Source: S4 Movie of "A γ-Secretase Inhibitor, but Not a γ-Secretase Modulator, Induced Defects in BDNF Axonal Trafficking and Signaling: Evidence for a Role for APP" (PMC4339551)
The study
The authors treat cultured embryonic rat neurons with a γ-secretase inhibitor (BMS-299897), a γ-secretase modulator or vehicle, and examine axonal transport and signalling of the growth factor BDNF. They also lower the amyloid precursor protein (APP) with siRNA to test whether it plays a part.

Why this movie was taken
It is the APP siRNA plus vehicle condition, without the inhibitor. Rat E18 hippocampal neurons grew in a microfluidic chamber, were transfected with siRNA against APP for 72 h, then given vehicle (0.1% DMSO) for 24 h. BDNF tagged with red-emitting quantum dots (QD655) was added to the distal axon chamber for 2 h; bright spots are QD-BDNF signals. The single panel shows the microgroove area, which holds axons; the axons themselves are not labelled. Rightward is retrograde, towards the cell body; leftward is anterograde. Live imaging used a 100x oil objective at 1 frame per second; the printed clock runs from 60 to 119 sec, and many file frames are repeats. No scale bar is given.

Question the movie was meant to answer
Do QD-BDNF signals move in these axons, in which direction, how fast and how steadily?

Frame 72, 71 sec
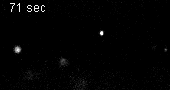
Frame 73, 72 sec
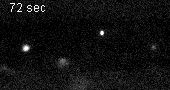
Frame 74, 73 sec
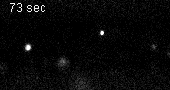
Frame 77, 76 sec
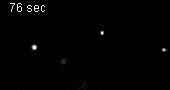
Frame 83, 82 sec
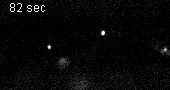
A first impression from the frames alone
The fast QD-BDNF cargo retraces the distal cargo's bent path across the field, so the overtake probably happened in one axon or one tight bundle. Frames: the streak at 100 sec lies where the distal cargo sat near 70-72 sec and tilts as that cargo's path did when it stepped sideways at 72-73 sec. At 101-102 sec the fast cargo lies on the positions the distal cargo held near 78-82 sec. At 107-110 sec it lies on positions the distal cargo reaches at 112-113 sec. Both probably leave the field on nearly the same line, well to one side of the soma-side cargo's line. This goes beyond the notes' 'almost the same line' at the moment of passing, because the paths agree along several bends over tens of seconds. Inference: a shared axon with at least two usable microtubule lanes, or room for one endosome to pass another. Two fasciculated axons closer than the resolution remain possible.

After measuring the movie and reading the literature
Fast BDNF cargo roughly follows a slower one
In one overtaking event, a fast BDNF particle stays within a fifth of a micrometre of a slow one's earlier or later path but does not retrace it exactly, so this movie cannot tell one shared axon from two touching axons.

The test that would decide this, a membrane label showing one axon or two, cannot be run here. Everything below concerns one overtaking pair and 11 positions of the fast cargo.

In this movie a slow BDNF endosome crosses most of the field in about 50 s, and a fast one crosses it in about 10 s and passes it near 104 s. The first reader proposed that the fast cargo retraces the slow one's bent path, so both probably shared an axon or tight bundle.

I fitted both cargoes, corrected vertical drift with the immobile upper spot, and scaled by the 5 µm bar in frame 1. The coarse claim holds: 11 of 11 fast positions lie within 0.19 µm of the slow path over about 21 µm, and the tilted entry matches. Two other cargo lines in the field are 0.7-2 µm away, so the measure does separate distinct lines.

The fine claim fails. The slow cargo repeats its own path to about 0.1 px when it backs up and returns. The fast cargo cuts that bend, and beyond the pass 5 of 11 positions, consecutive, lie a mean 0.15 µm to the other side before the gap nearly closes. Synthetic streaks put on the slow path were recovered within 0.01 px there, and streaks put 1 px off were recovered as 1 px. The offset is therefore real in these pixels, barring a local flex of the axon. Only 4 of 11 positions agree within 0.35 px. A shared exit could not be checked.

The reader's refuting test was a constant offset above error. The offset is above error but not constant, so neither one axon nor two is refuted. Separate microtubules in one axon fit, and so do two slender axons that touch or cross. S1, the one other movie of five with a measured overtake, weakens the one-axon reading: its two cargoes approach on paths 0.6-1.1 µm apart, then run 0.2-0.5 µm apart and seem to swap the lead. I put one axon at about 50% and two at about 45%; these are judgements.

The source paper plots this event as crossing lines in Fig 7B, and the S1 one in Fig 2B, with no comment on lateral position. The nearest paper I opened, PMC9008462, reports paired BDNF quantum dots under 1 µm apart in one axon, and PMC6823667 reviews bypass by track switching. What remains new is a lateral separation measured for one pair, and a correction: the fast cargo approximates the slow path but does not retrace it.

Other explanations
1. Two fasciculated or crossing axons: for, sign-changing offset, several lines nearby, S1; against, nothing in these pixels. About 45%.
2. One axon and one identical track throughout: against, 5 of 11 positions offset by a mean 0.15 µm, injection test returns about zero there. About 2%.
3. Local flex of the unlabelled axon between the two passages: the slow cargo reached the same stretch about 4-5 s later and immobile spots barely moved; not excluded. About 3%.
4. Drift, display scaling or fit bias: display scaling flickers and drift is about 1.3 px per 60 s, but corrected; injection excludes fit bias. It explains neither the agreement nor the offset.
5. Different height: at the distal edge the fast streak is narrower (1.9 px, 1.7-2.3) than the slow cargo at 70-71 s (2.4-2.7 px), with stable static spots. This goes mildly against one identical track, but x is not exactly matched.

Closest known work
Nearest opened: PMC9008462 (passages read): BDNF-QDs moving by active transport along the same axon in closely paired (<1 µm) configurations, n=6/202. Same probe and multiple cargoes per axon; no overtaking passage matched.
PMC6823667 (passages read): review; cargo can switch to a less crowded microtubule and bypass crowding. General mechanism, not this measurement.
PMC4674899 (passages read): axonal endosomes localised to 20-30 nm across the microtubule; no overtaking pair.
PMC4735336 (keyword search in text, no match).
PMC5482975 (abstract opening only): 3D vesicle motion around obstacles in cells.
What is left as new: only the lateral separation measured for this one overtaking pair.

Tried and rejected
Leave-one-out by deleting both neighbouring segments gave a meaningless 1.17 px median and was replaced. Following the fast cargo to its exit failed. Defocus width as a depth cue is too weak. The early traveller as a third user of the same line was rejected: it is 0.7-2 µm away. My first reading of S1 as a wide-apart pair only was incomplete; frame-by-frame positions show close side-by-side running with apparent lead swaps.

